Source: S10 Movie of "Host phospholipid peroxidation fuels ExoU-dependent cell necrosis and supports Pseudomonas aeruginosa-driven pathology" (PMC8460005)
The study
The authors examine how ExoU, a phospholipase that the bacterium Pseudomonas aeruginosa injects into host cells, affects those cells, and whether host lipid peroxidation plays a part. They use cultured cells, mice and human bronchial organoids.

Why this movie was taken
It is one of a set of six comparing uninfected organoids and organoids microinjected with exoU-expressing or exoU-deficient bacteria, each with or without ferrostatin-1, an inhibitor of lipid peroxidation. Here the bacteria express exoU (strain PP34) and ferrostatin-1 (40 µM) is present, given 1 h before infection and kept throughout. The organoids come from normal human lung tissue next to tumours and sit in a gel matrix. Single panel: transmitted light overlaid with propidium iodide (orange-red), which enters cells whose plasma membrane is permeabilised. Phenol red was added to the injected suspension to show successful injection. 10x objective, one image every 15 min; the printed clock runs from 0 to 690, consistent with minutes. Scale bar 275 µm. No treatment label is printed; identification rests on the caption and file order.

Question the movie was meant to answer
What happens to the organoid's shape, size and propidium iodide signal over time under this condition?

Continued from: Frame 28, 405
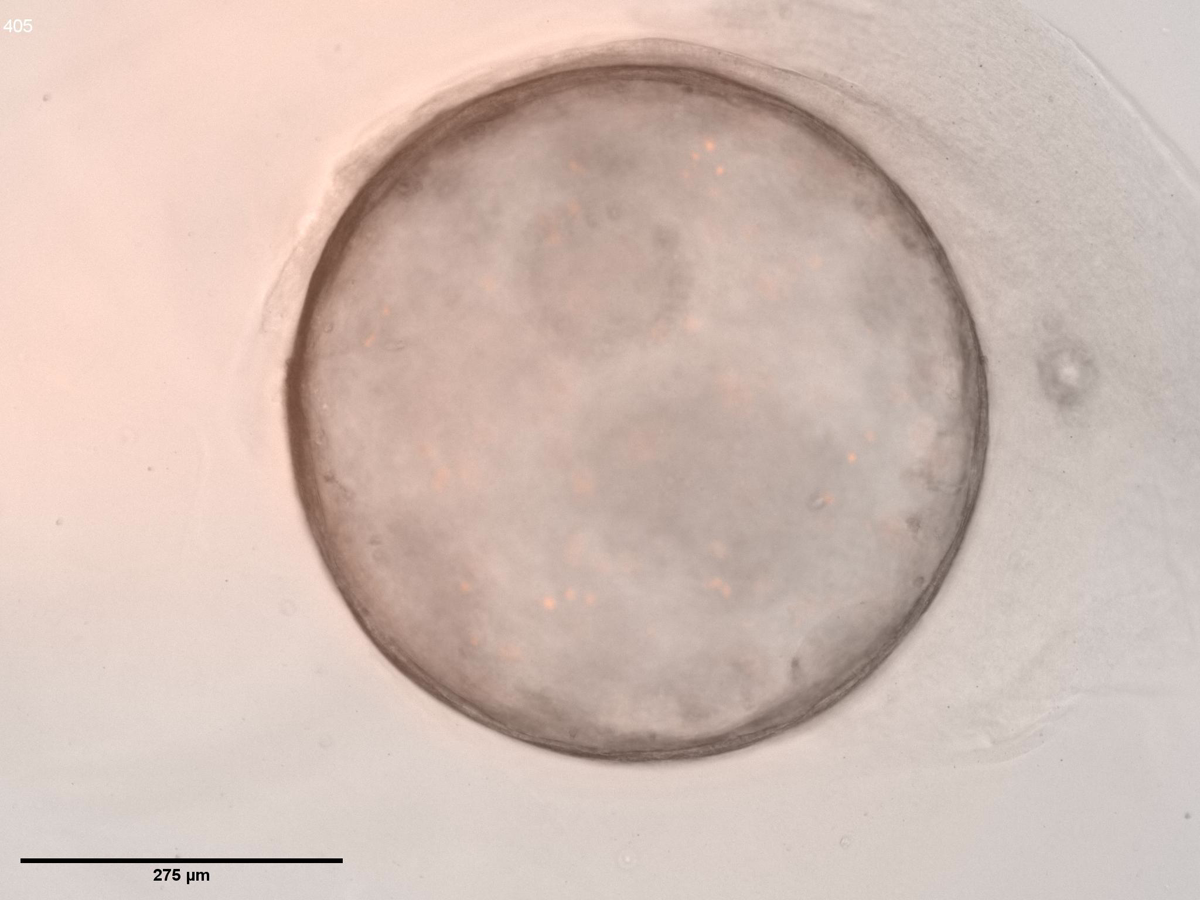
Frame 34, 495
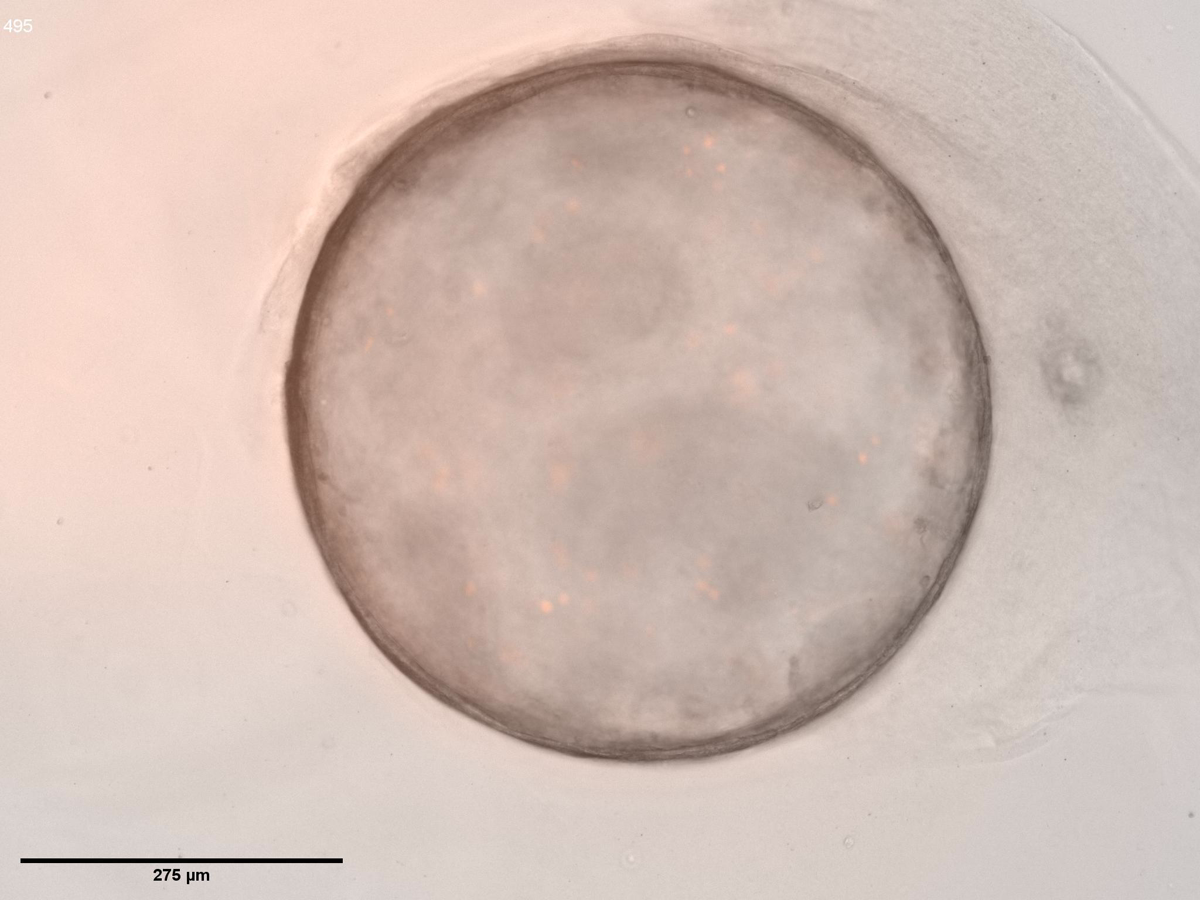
The epithelium is still sealed and inflated, and its fluid balance is now close to steady. Diameter rises only from about 597 to 600–603 µm, around 2% more volume and near the limit of measurement, though debris beside the organoid is nudged slightly outward. Growth has slowed further since clock 405, as expected if wall and gel tension increasingly oppose fluid entry; weakening secretion is also possible.

Propidium iodide still marks scattered cells, without a spreading patch over eight hours into the movie. A few faint points near the rounded body sharpen gradually, and some shift several micrometres relative to others, so changing depth probably explains much of this; a few newly permeabilised cells are possible. Some dyed cells may therefore be loose in the lumen or on opposite walls.

The rounded body loses its particle-bearing edge and drifts slightly, supporting a mobile luminal globule. The persistent barrier fits ferrostatin-1 protection, but ExoU delivery remains unverified here.

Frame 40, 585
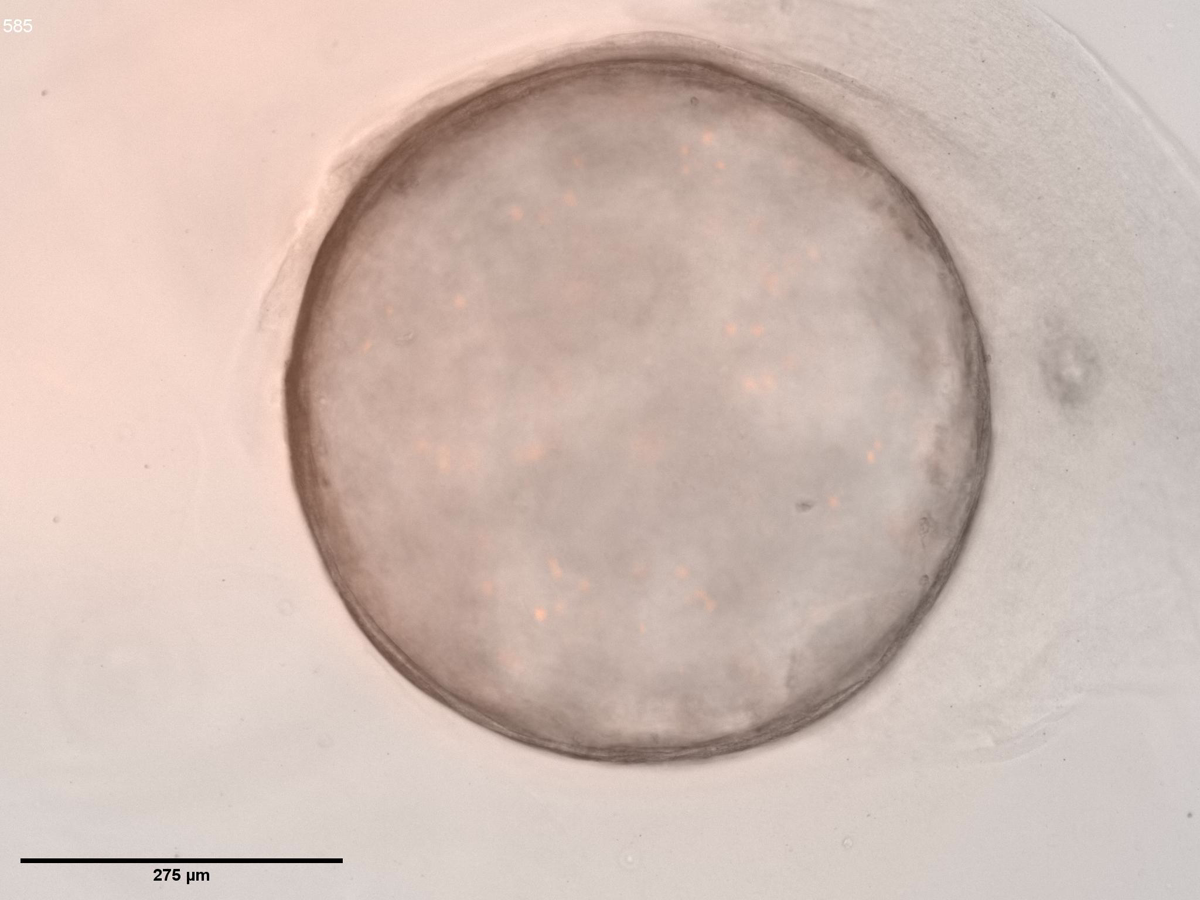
The epithelium is still sealed, and its fluid balance has reached a near plateau: the organoid stays round at about 603 µm across, gaining at most about 1% in volume over 90 minutes. Inward fluid transport probably now matches leakage against wall and gel tension, with no sign of collapse.

Outside the cyst, something new is appearing. From about clock 540 a faint, ring-like blur forms in the gel some distance away, and a broader darkening spreads beside one flank; both deepen with each image. They lie out of focus while nearby debris stays equally sharp, so refocusing is unlikely. Growing bacterial colonies outside the organoid, or material seeping from it, are possible, but neither is resolved.

Propidium iodide still marks scattered cells. Several points brighten after clock 525 while others fade, so depth explains some of the change, though a few newly permeabilised cells are possible. Some dyed cells drift about 2% farther apart although the outline holds; slight stretching of the wall above or below focus, local cell movement or drift of loose cells could do this. Both rounded shadows over the cyst fade, by leaving focus or dispersing.

Nearly ten hours in, widespread permeabilisation remains absent, consistent with ferrostatin-1 protection but not proof of it.

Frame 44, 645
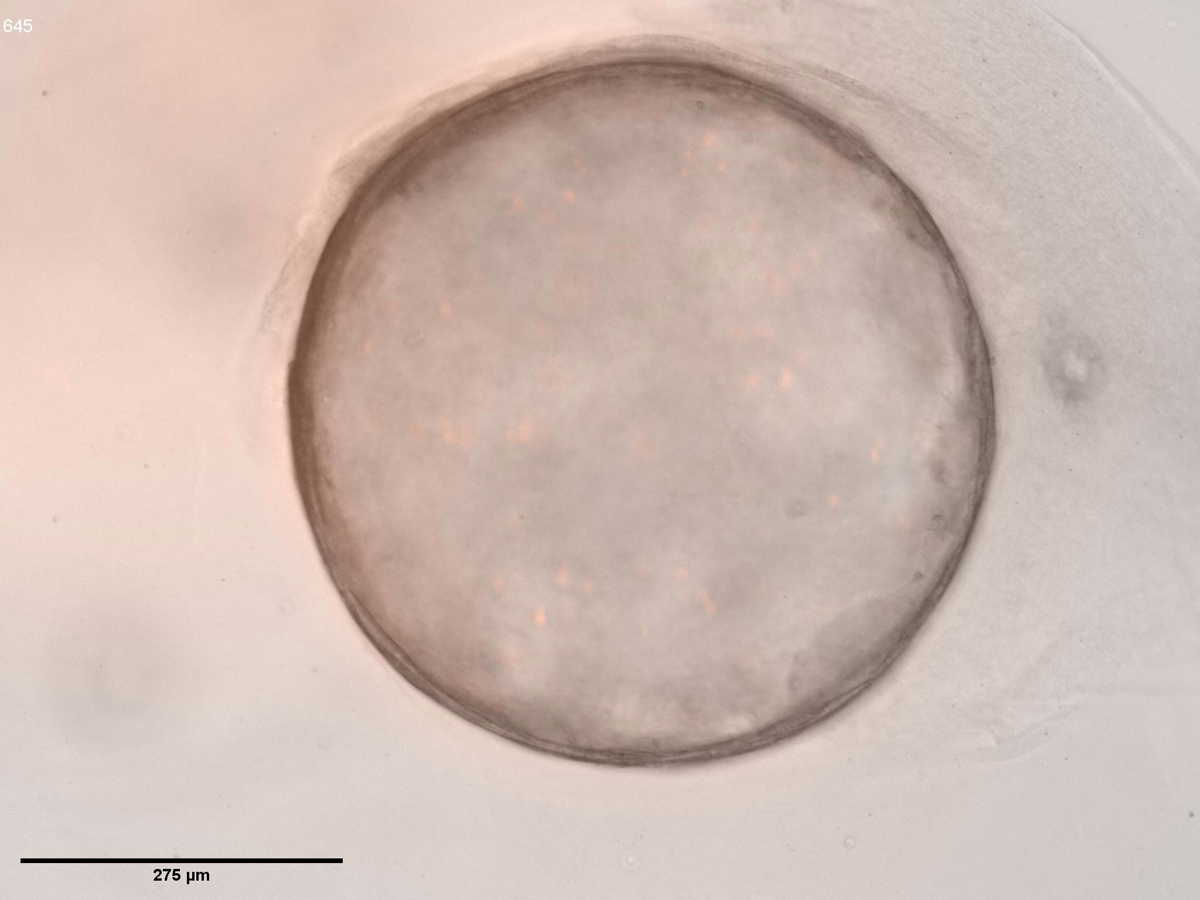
The epithelium is keeping its lumen at nearly steady volume: the organoid stays round at about 602 µm across, so the plateau has lasted roughly two and a half hours. A dip of under 2 µm after clock 630 is at the limit of measurement. Holding that inflation needs a sealed wall and probably continued ion-driven secretion balancing slow leakage, although a tight wall with both flows low would look similar.

The two dark areas in the surrounding gel are growing much more distinct. The ring-like blur deepens about threefold over this hour and reaches roughly 100 µm, and the darkening beside one flank deepens too and gathers into a smear. Such accelerating darkening suits bacteria multiplying outside the cyst, or material accumulating from a leak, but both are guesses because the bodies stay out of focus.

Propidium iodide still marks scattered cells, with no cluster growing into a patch almost eleven hours into the movie. Several dyed cells near the centre move gradually by 10–20 µm in different directions, while others nearby stay almost fixed. Because the outline is constant, this weakens the wall stretching suggested at clock 585. Dead cells loose in the lumen, or carried by migrating living neighbours, explain it better.

The lasting inflation fits ferrostatin-1 protection, but ExoU delivery remains unverified here.

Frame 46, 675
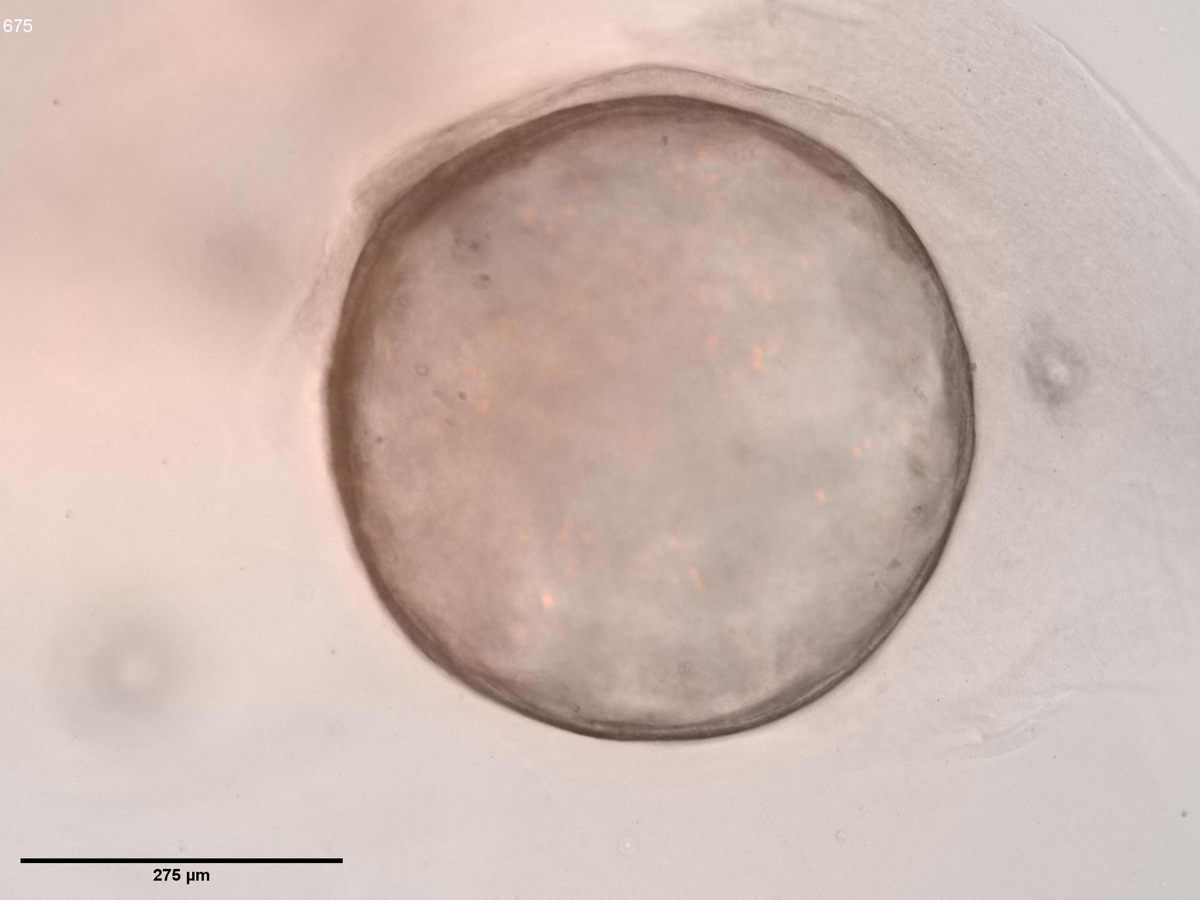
The epithelium has abruptly lost its fluid balance, and the cyst is deflating. Its diameter falls from about 603 to 590 µm by clock 660, then to 552 µm by 675, a loss of nearly a quarter of its volume, mostly in the last 15 minutes. Dyed cells and gel debris on opposite sides converge, so this is real shrinkage. The wall pulls farthest inward along one flank, leaving a loose layer and a fold in the surrounding material, and it thickens there by about a third while the rest does not.

That flank is the one beside the dark smear in the gel, which has darkened further. The sudden onset favours fluid escaping through a local breach or opened junctions, perhaps on this side, with the stretched wall recoiling; overpressure could cause this without infection, as in other cysts. Delayed ExoU damage is also possible: in cultured cells ExoU collapses the cytoskeleton before the plasma membrane fails (PMC4111512). Active contraction could contribute. Small unstained bodies appear near the same flank, perhaps debris carried by flow or brought into focus.

Propidium iodide still marks scattered cells, but a diffuse haze now rises on that side while the gel outside stays unchanged. Most volume is therefore lost without an obvious stained patch, although out-of-focus permeabilised cells could feed the haze.

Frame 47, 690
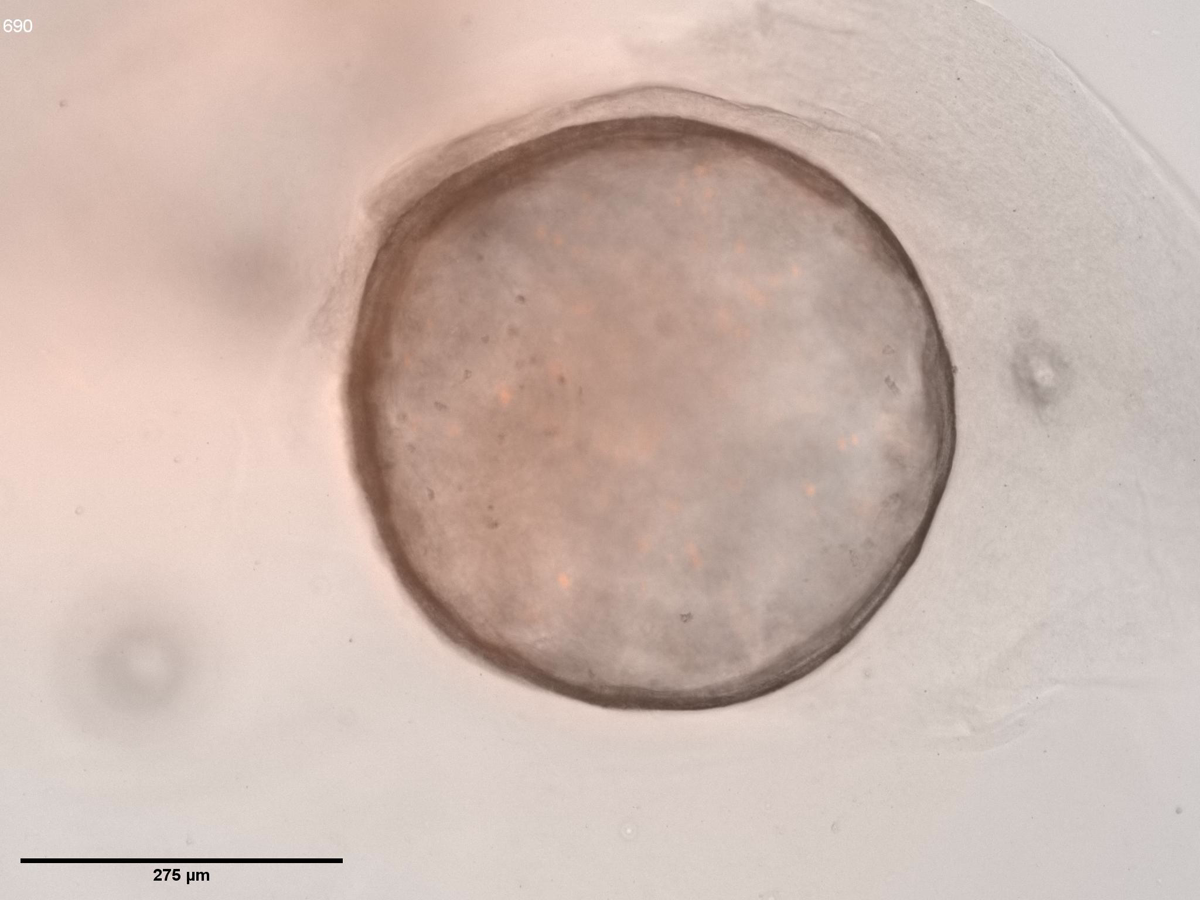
The epithelium is still letting its fluid go, and the cyst shrinks from about 552 to 510–515 µm across. That is roughly another 20% of its volume, or nearly 40% since the plateau. The loss per 15 minutes is similar to the last interval, so deflation has become steady rather than accelerating further. Dyed cells on opposite sides converge, and gel debris and the dark bodies outside are drawn inward, so those bodies probably sit in the gel. The outline becomes slightly uneven, and the rim stays thick mainly on the indrawn flank, as expected if stretched cells there recoil and become taller. A persistent leak through a breach or opened junctions remains most likely, with active contraction possible.

Many more small unstained bodies become visible near that flank, probably debris or shed cells gathered or refocused as the lumen shrinks.

Propidium iodide still marks scattered cells, but the haze has strengthened into a broad glow over the half of the cyst facing that flank. Compaction alone could raise it somewhat; dye in the lumen or permeabilised cells out of focus could add more, so the start of wider membrane failure cannot be excluded. Barrier function has failed before any sharply stained patch appears. That fits delayed or partial protection by ferrostatin-1, but this cyst alone cannot show whether ExoU or simple overinflation caused the leak.

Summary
The bronchial organoid is a cyst whose size reflects fluid entering the lumen, probably by ion-driven secretion, against leakage and wall tension. Its epithelium started sealed and round, about 580–590 µm across. It lost roughly 10–14% of its volume by clock 105–120, perhaps through the injection track or loosened junctions, then regained it by about clock 225–270. Gains slowed as it reached a plateau near 603 µm (clock 495–645), about 9–12% above its starting volume, consistent with tension increasingly opposing fluid entry. From about clock 540, out-of-focus dark bodies appeared and deepened in the gel outside, one beside the flank that later gave way. After clock 645 the cyst abruptly deflated, reaching 510–515 µm at 690, nearly 40% below plateau volume, while its wall thickened on that flank and became slightly uneven. A breach or opened junctions probably let fluid escape.

Propidium iodide marked scattered permeabilised cells throughout; a diffuse glow rose over one half of the cyst during deflation, without a sharp stained patch. Most of the epithelium therefore showed no clear permeabilisation when fluid retention failed. ExoU delivery and lipid peroxidation were not visible.

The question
Under this condition the organoid stays nearly circular and inflated for about 11 hours: 580–590 µm at clock 0, about 557 at 105, 590 at 315 and 603 at 585. It then shrinks quickly, to 552 µm at 675 and 510–515 at 690, becoming slightly irregular. Propidium iodide remains scattered, varying partly with focus, with a late one-sided haze but no confluent staining in the focal plane.

The movie answers the descriptive question clearly for shape and size, and partly for propidium iodide, because one focal plane cannot count every stained cell. It does not by itself show protection. In the companion recording with exoU-expressing bacteria and no ferrostatin-1, a strongly stained zone spreads from about clock 405–435, and the cyst deflates from about 480 while pushing out an unstained bulge. The uninfected and exoU-deficient cysts show no sudden collapse, although some carry stained patches from the start. Later failure with little staining therefore fits partial protection, but each condition is one organoid and this recording ends mid-deflation.

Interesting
1. The cyst deflates before any confluent propidium iodide entry (clock 660–690). Barrier failure may precede mass lysis, through a local tear, junction opening or contraction; in cultured cells ExoU collapses the cytoskeleton before the membrane fails (PMC4111512). I am confident of the shrinkage, but not its cause, and the late haze could be early lysis out of focus. Luminal fluorescent dextran with labelled ZO-1 and myosin imaging, in infected and uninfected cysts, could separate these.

2. Dark bodies deepen in the gel at an accelerating pace for nearly two hours before the collapse, then move inward with the gel. Bacteria growing outside the cyst, or material leaking from it, are guesses; I am confident only that the bodies are real and come first. Fluorescent bacteria and focal stacks would tell.

3. The early volume loss reverses, then overshoots. The wall may reseal after injection while secretion continues, or luminal solutes may draw in water. The volume change is fairly certain; the mechanism is a guess. Mock injection, dextran retention and CFTR inhibition would test it.

4. Two unstained rounded bodies change independently of the wall: one present from the start spreads and fades, and a second sharpens by clock 315–360 and later fades. Some dyed points also move under a stable outline. Mucus globules and dead cells in the lumen, or a migrating epithelium, could explain these. I am moderately confident of the movement, but not of identity or depth. Confocal stacks with mucin, nuclear and membrane labels would tell.

